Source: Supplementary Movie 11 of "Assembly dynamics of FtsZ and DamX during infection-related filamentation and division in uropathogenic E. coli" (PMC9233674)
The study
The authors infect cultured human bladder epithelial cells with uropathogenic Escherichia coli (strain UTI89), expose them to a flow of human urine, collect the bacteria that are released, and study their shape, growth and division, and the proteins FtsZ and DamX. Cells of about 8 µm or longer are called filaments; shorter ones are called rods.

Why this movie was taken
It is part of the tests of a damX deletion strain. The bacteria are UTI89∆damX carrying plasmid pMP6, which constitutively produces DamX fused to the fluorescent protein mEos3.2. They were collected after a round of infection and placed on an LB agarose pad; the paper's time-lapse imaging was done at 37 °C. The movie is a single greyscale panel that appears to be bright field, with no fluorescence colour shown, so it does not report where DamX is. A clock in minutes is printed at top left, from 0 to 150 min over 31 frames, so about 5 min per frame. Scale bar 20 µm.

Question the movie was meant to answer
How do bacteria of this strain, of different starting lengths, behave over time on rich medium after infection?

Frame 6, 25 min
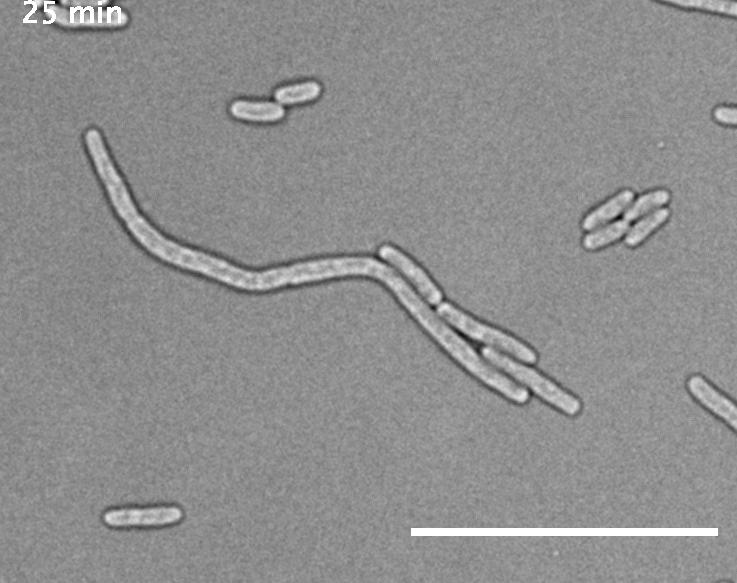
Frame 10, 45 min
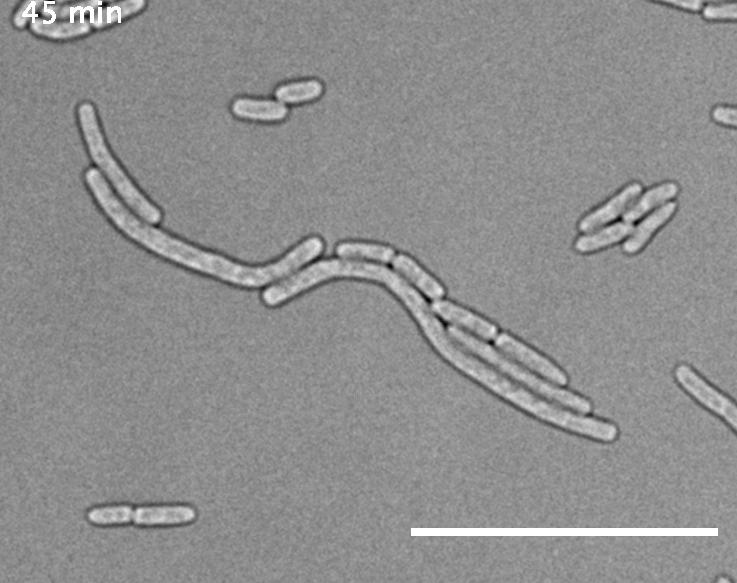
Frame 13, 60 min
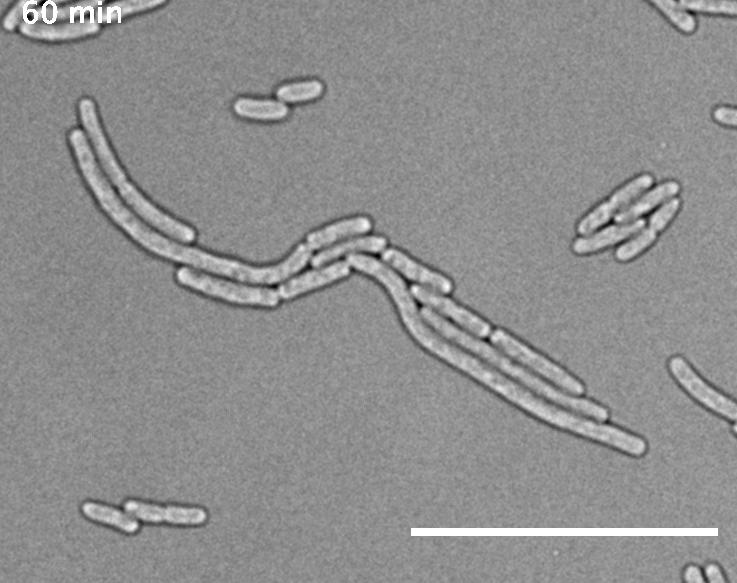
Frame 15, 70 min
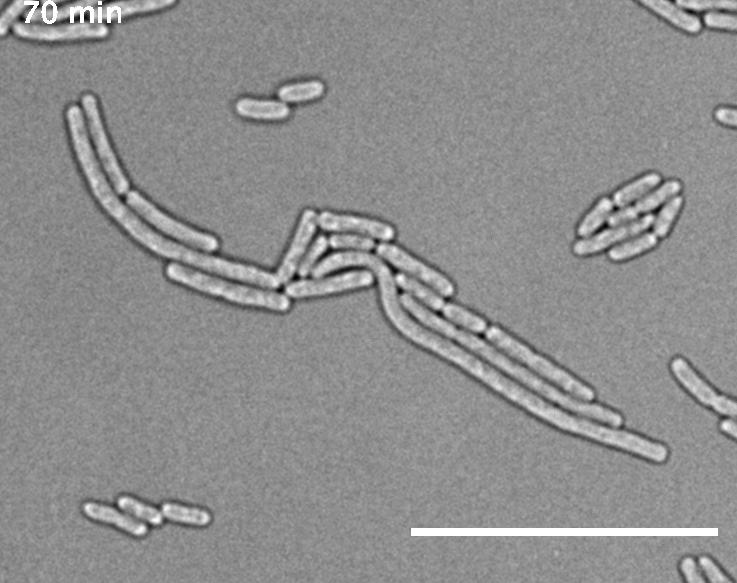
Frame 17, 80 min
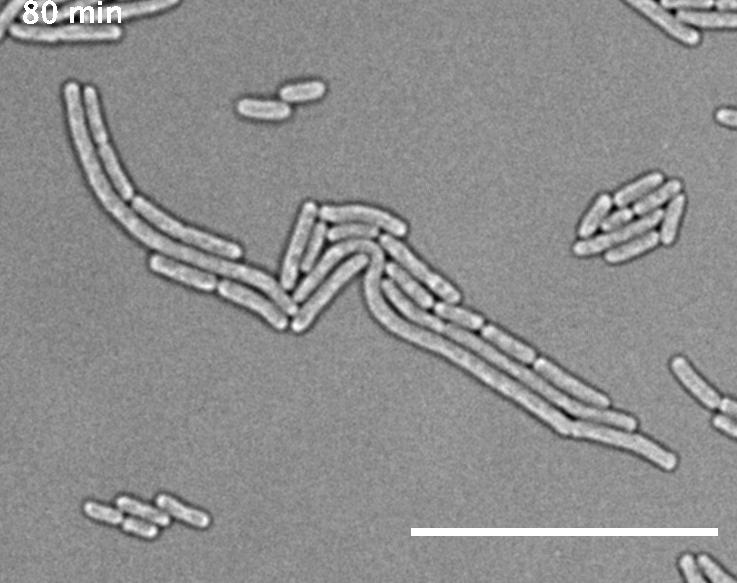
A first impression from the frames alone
A rod-length daughter of the filament becomes a filament again before dividing. Seen: the first offspring is about 5 µm when cut off by 10 min, then about 10 µm at 45 min, 14 at 60, 16 at 70 and nearly 19 at 80, and it divides only by 90 min, into about 6 and 16 µm. That is close to two length doublings in about 70 min, similar to growing cells around it, so division is skipped and growth is not. Cells beside it divide at 5-10 µm meanwhile. Reversion is therefore not a one-way shortening: a cell that was below the 8 µm cutoff re-enters the filament class on rich medium, with no host cell or urine present. Inference: division capacity may be shared unevenly at the cut (FtsZ, a mature divisome or DamX level), or plasmid-driven DamX may delay division in this cell. Chance variation is possible with one cell.

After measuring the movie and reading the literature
A filament's short daughter skipped a division round
One rod-sized cell cut from a bladder-infection filament kept growing at a normal rate but reached about 17-18 µm before its first visible constriction, while the tracked cells around it divided at about 8.5-12 µm.

Two tests that the idea needs could not be run: this movie carries no FtsZ, DamX or membrane signal, and I did not count how often such cells occur in this or control strains. What follows is about one cell.

When filaments of uropathogenic E. coli return to rods, they pinch off short cells that are expected to divide into shorter ones. The first cell cut from the large filament does not do so at once. It is 5.7 µm long at 10 min. I followed both poles in every frame as it slid between the parent and a neighbour and traced its length. It grows exponentially, doubling in 39 min, to 10 µm at 40 min, 14.2 at 60 and 18.2 at 75. Five comparison cells double in 37-54 min and divide at about 8.5-12 µm after roughly 20-45 min. Growth is thus normal and about one division round is missed. Of two filament offspring tracked from below 8 µm, one did this.

The first report needs correcting. The first constriction shows at 70-75 min, about 5 µm from the left pole. A second cut near the other end appears at 90 min, giving three cells of about 7.4, 10.5 and 5.8 µm, not two of 6 and 16. Passing 8 µm is unremarkable: all five comparison cells did. Also against a clean reading, a dip in brightness at 55-60 min is deeper than that of the real cut at 75 min, though gone by 65; the measure is not specific, but a partial septum is not excluded.

Of three other movies opened, one clearly shows a related event: in SM3 a released rod grew from 3.3 to 19.1 µm over 95 min before separating, but its birth was not filmed. A daughter in SM9 reaching 10.6 µm is weak evidence, and SM6 was only viewed.

The source paper covers most of the ground: early divisions sometimes give abnormally long cells, soon corrected; abnormal division in the damX deletion does not follow birth length; division rings in long cells often dissolve. It does not describe this cell or link birth to division length in single cells. Several figure images remain unopened.

The best reading is ordinary variation in division timing. An unstable ring, uneven inheritance of division proteins, or excess DamX are untested causes. The event is real in one cell, and a new case of a known kind.

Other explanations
1) Uneven sharing of division capacity at the cut (FtsZ, mature divisome, DamX), about 0.13. For: 1 of 2 tracked short offspring divided on time and the other did not. Against: no direct evidence; untested.
2) Plasmid-driven DamX (about 1.5x wild type by western blot) delays division in this cell, about 0.05. For: strong damX overexpression filaments UTI89 (PMC4981707). Against: 5 of 5 other tracked cells of this strain divided at 8-12 µm; SM3 shows rod-to-filament growth and is described as UTI89 filaments, not the damX strain; only about 3% of LB-grown pMP6 cells exceed 8 µm (source paper). Untested.
3) Mechanical confinement (the cell is sandwiched from about 30 min), about 0.04. For: timing coincides. Against: growth rate unchanged, packed neighbours divide, the SM3 rod was free at first.
4) Hidden or partial septum, identity swap or length error, about 0.05. For: the dip at 55-60 min is deeper than that of the real cut. Against: it vanishes by 65 min and lies at 0.42 of the length, not at 0.27; poles were followed in all frames.
5) Remaining infection stress, about 0.03; not testable here.

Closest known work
Nearest, opened: PMC9233674 (source). Same: long first- and second-generation cells during reversal, unstable Z-rings, abnormal division unrelated to birth length in the damX deletion. Left as new: only one linked trajectory, from a 5.7 µm birth to 17-18 µm before the first constriction, in the complemented strain.
PMC4981707 (Khandige 2016, opened at keyword passages): damX overexpression gives reversible filaments and damX deletion blocks filamentation; the passages read do not describe re-elongating daughters.
PMC11137094, PMC5895768, PMC8594374 (seen in search, not opened): E. coli size-control background. Work on division-site placement in other E. coli filaments is recalled only, not found in the searches; it is a lead, not a test.

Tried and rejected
Identity swap with the long straight piece: rejected, both poles followed in every frame. Abnormal growth: rejected, 39 min doubling lies within 37-54 min of 5 tracked cells. 'Divides only at 90 min into 6 and 16 µm': rejected, first notch 70-75 min, three cells by 90-95 min. Passing 8 µm as a special event: rejected, 5 of 5 comparison cells also did. Septum detection by ridge brightness and width: not specific, and it left an unexplained dip at 55-60 min. Middle piece's later fate: viewed, too crowded to score. No population frequency was measured; SM6 was not tracked.

